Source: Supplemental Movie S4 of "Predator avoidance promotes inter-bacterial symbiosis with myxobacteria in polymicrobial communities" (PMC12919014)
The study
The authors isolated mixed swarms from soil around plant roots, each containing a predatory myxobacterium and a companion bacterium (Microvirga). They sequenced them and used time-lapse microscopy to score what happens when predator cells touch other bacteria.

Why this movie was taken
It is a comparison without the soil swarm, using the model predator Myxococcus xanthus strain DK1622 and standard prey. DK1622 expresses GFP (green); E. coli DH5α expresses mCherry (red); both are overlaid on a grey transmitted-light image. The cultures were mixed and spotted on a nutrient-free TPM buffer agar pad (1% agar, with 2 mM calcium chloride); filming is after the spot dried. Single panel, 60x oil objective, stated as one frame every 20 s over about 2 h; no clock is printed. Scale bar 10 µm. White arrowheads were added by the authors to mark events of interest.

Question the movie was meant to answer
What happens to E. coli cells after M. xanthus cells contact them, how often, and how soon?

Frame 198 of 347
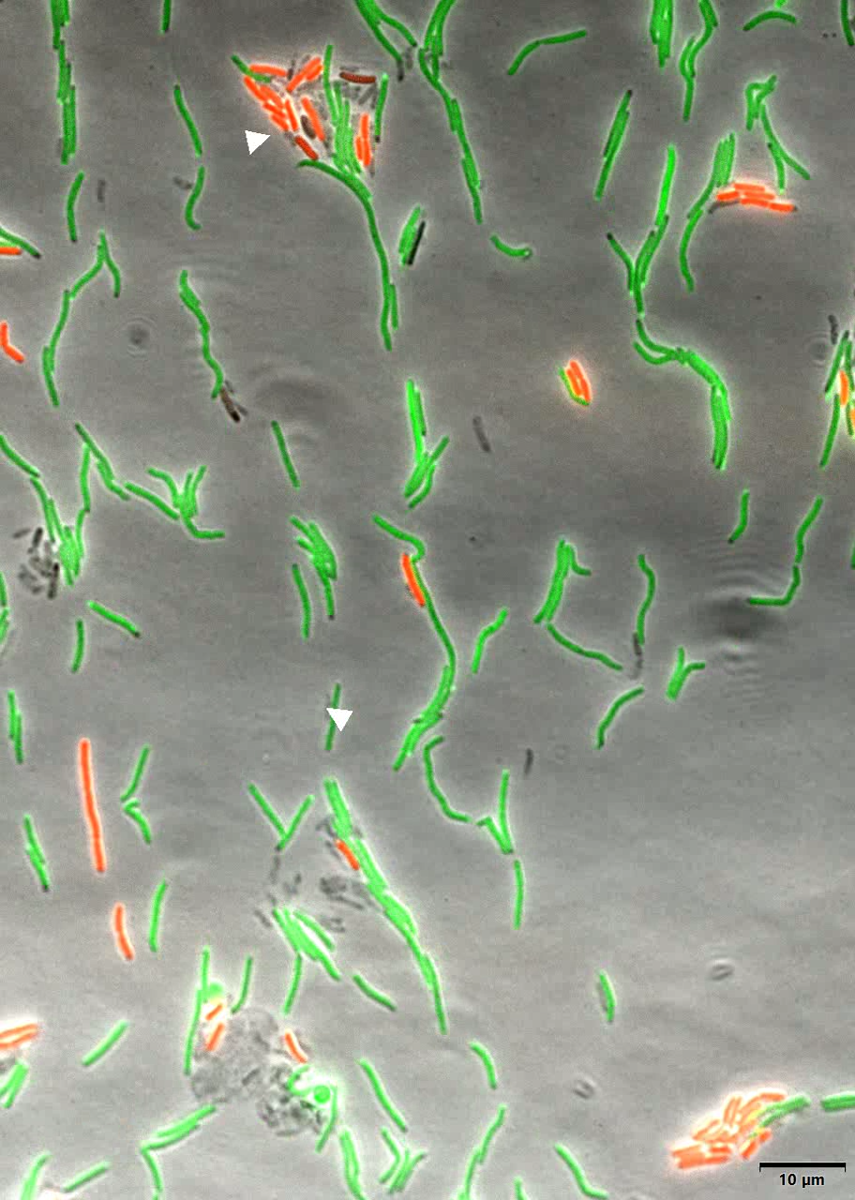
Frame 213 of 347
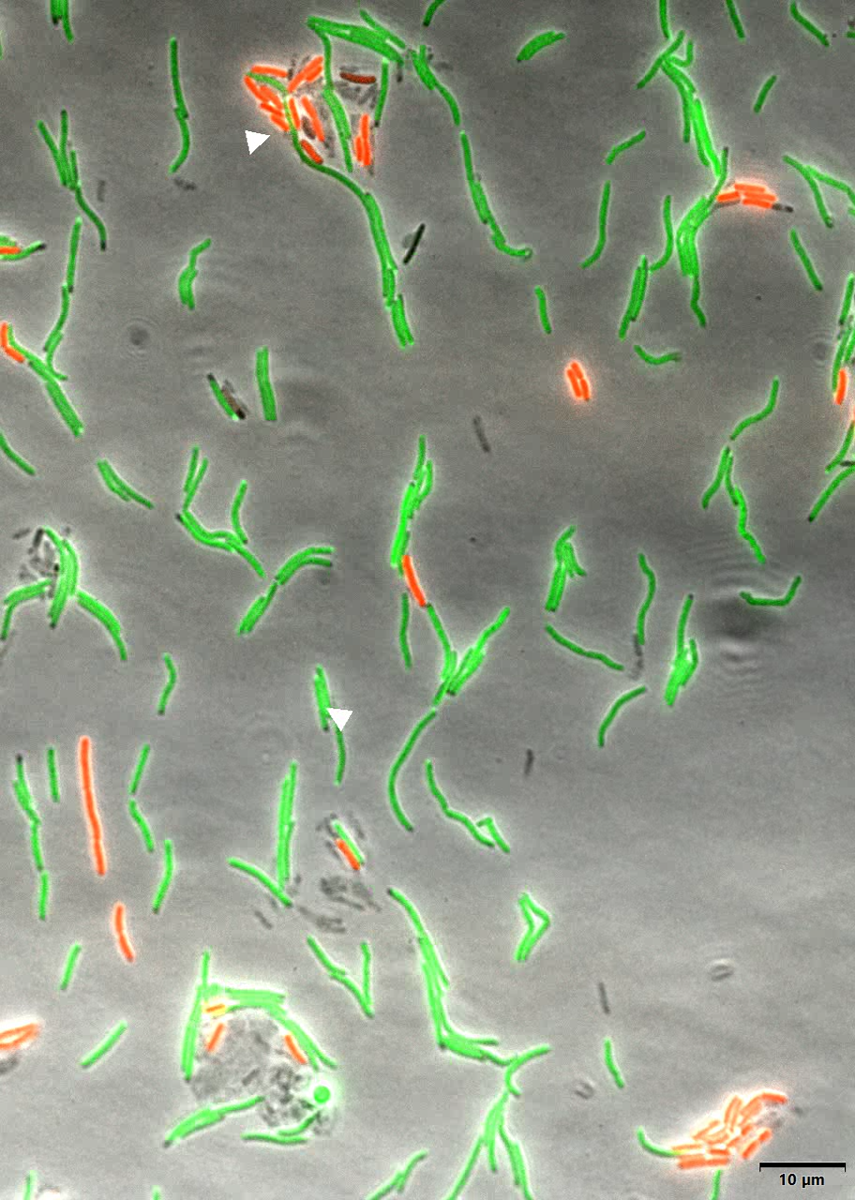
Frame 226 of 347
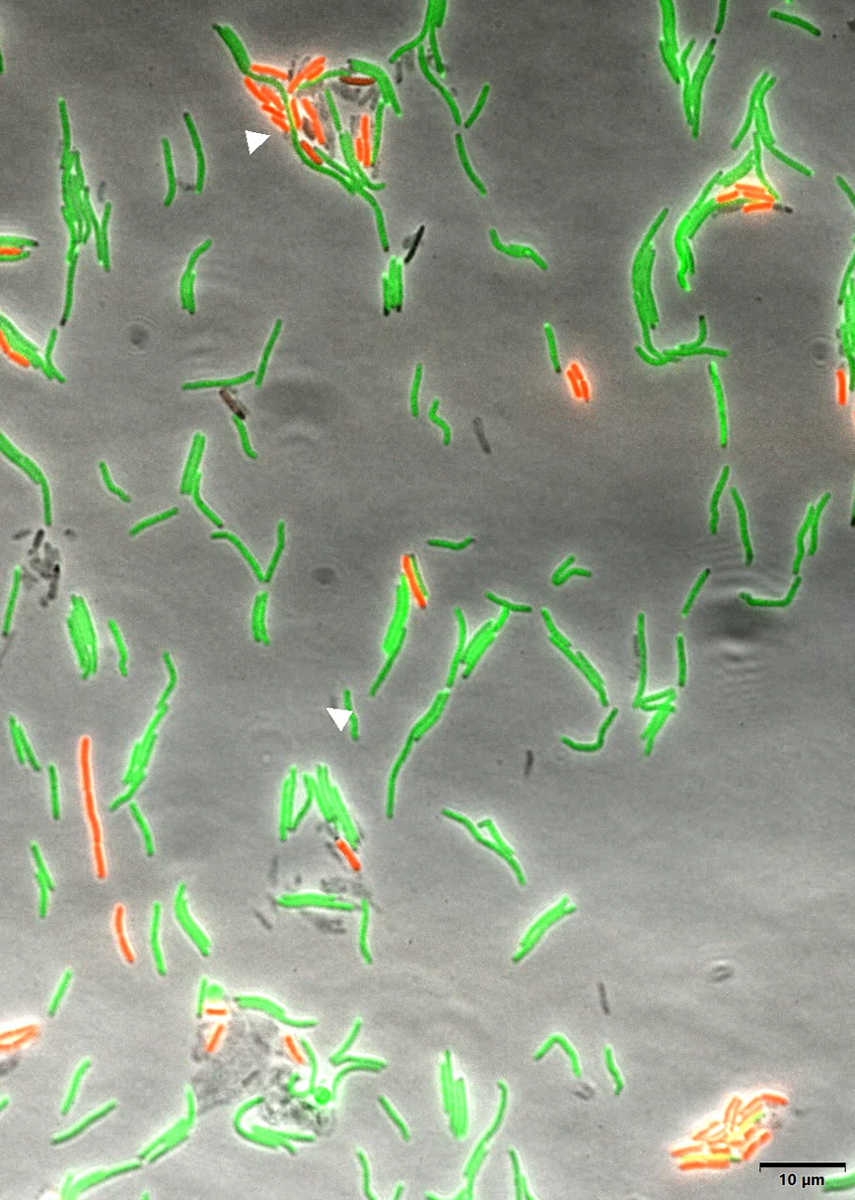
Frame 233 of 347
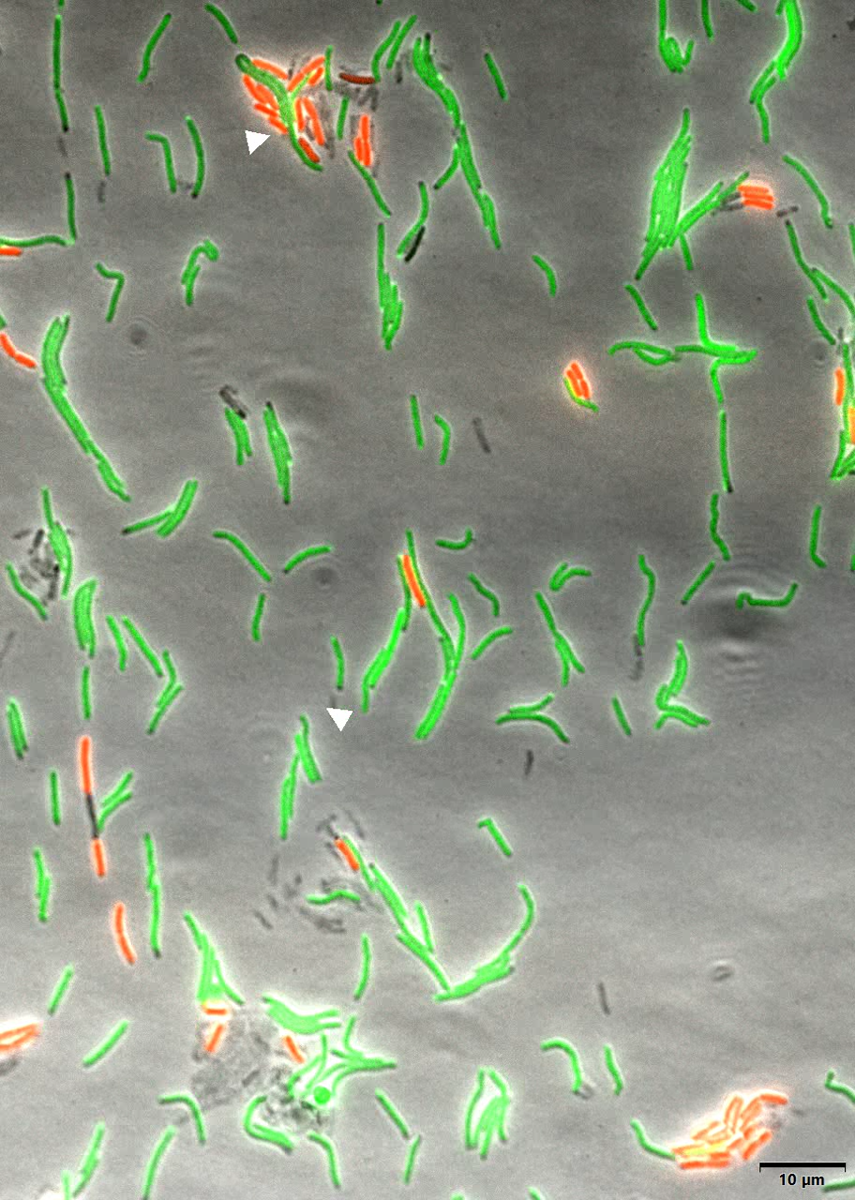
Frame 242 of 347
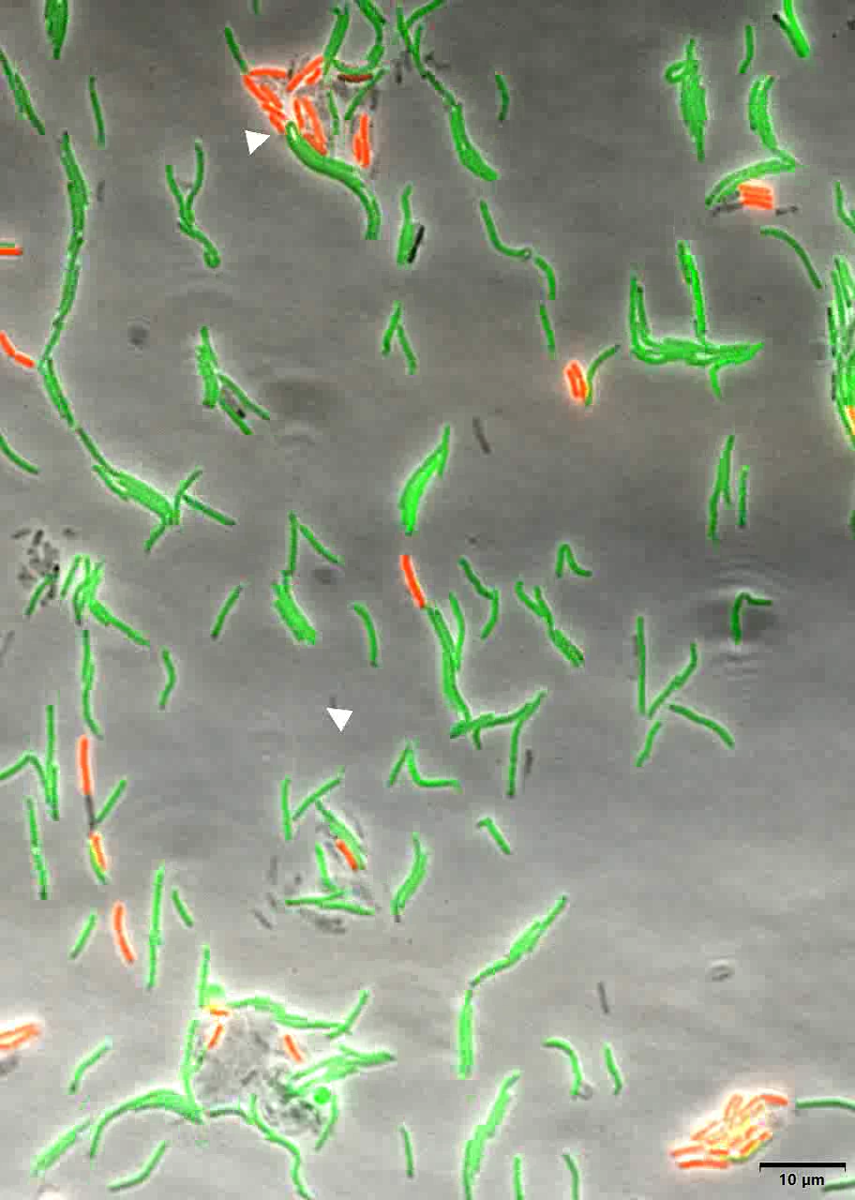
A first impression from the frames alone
A predator abruptly loses GFP but remains a conspicuously dark rod. Seen: one M. xanthus cell loses GFP within one 20 s step beside a bright neighbour, a pale bleb later swells from its side, and the rod is still dark at the end, whereas E. coli corpses fade to faint grey. Established: many GFP variants dim at low pH, and mCherry is less pH-sensitive. Inference: this may be lysis, but retained density also fits permeabilisation or acidification with much of the dense content kept. Kin attack, prey products or light stress could be the trigger.

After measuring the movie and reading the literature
Two predator cells suddenly lose GFP, stay dark
In two movies, one Myxococcus cell each abruptly lost its green fluorescence while its dark body remained visible for at least 13 to 56 minutes, most simply explained by a sudden membrane leak, though no test of leakage or cause exists.

The decisive tests of leakage, a permeability dye and a pH-insensitive second protein, cannot be run on these files. What can be settled is whether the rod is real, whether it is the same cell, and whether it happens again.

In S4 a predator in a small raft loses GFP: green minus red falls from about 200 to 69 between frames 176 and 178 and is near its floor at 180, while its neighbours stay green. Red and blue channels show one unchanged rod in place throughout, with blue patch correlation of at least 0.97. It is not an uncovered object or a stale compression block.

It repeats once. In S3 a bright green rod drops from 230 to 76 in one frame (322 to 323), while its dark outline persists to the end. Two clear cells in two movies is the whole count; a third candidate, at the S4 edge, is cropped and badly compressed. I had first passed over the S3 cell, because unlabelled rods there mimic the event.

'Remains conspicuously dark' needs limits. The S4 rod does not pale at the moment of loss, but does so slowly over 50 minutes, and shortens from about 6.5 to 4.7 um. The S3 rod pales partly at once. All six tracked non-fluorescent objects in S4 are paler by median, yet one stayed rather dark for over 50 minutes before fading and another kept a dense pole. Few were proven to be former prey. Dense remnants are therefore not special to predators. The bleb was hidden until frame 200, so its swelling is unproven.

I read both cells as suddenly permeabilised: soluble GFP escapes, while larger contents linger. That is inference. Quenching by acidification remains possible, especially in S4, but explains bleb, shortening and the S3 density drop less simply. The trigger is untested. No red prey touches the S4 cell, whereas S3 also contains another predator. Another S4 cell balloons but keeps its GFP, so envelope deformation alone does not cause the loss.

The source paper counts prey lysis only, and Figure 6 and the movie legends do not mark these predators. The nearest paper shows instantaneous loss of cytosolic fluorescence in prey under Myxococcus contact; sibling toxins and developmental lysis are known causes of M. xanthus death. What is left is modest: the familiar sign of prey death, seen in two predators and not recorded.

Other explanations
Acidification or quenching without leakage, about 15-20%. For: S4 density unchanged at loss. Against: S3 density falls at once; bleb and shortening in S4; near-complete loss. Not excluded.
Hidden object uncovered or green cell departing, under 3% in S4 and about 10% in S3, where cells are crowded. Against: blue rod continuous.
Codec or display artefact, under 3%. Against: neighbours stay green; two movies.
Bleaching alone, under 3%: single cells, 1-3 frames.
Triggers: sibling attack, starvation lysis, light or mechanical stress; in S3 also Archangium. Not ranked. No red prey touches the S4 cell at loss, so direct prey contact is not needed there.

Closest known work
PMC8460266 (Seef 2021), opened, passages; nearest: E. coli under M. xanthus contact loses cytosolic GFP or mCherry instantaneously, with contraction of the dense cytosol, read as plasmolysis. Same: abrupt single-cell loss. Differs: prey, known attacker. Left as new: the same sign in 2 predator cells, with no prey contact at loss in the S4 case.
PMC5562445 (Vassallo 2017), opened, passages: SitA toxins cause filamentation or rounding and lysis of DK1622 targets over 24 h. Same: predator cells die. Differs: engineered non-immune targets, no rapid dark rod in passages read.
PMC5801462 (Troselj 2018), opened, passages: T6SS kills unlike siblings, tsxEI mutants round up; notes that over half the population lyses in development. Differs in time scale and shape.
PMC10433427 and PMC5509375: abstracts only; reviews of killing systems, and permeabilisation imaging in E. coli.

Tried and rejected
Hidden rod in S4: rejected. Stale codec block as cause: rejected, kept as a timing limit. Bleb swelling: not shown. My earlier claim that the S4 remnant keeps its density: withdrawn, since it slowly pales. My earlier claim of no repeat in S3: withdrawn after channel-separated inspection. Automatic E. coli before/after density: contaminated by moving cells. The a check dark objects as proven prey corpses: mostly unproven, red history found for few. Light as trigger: only background literature.

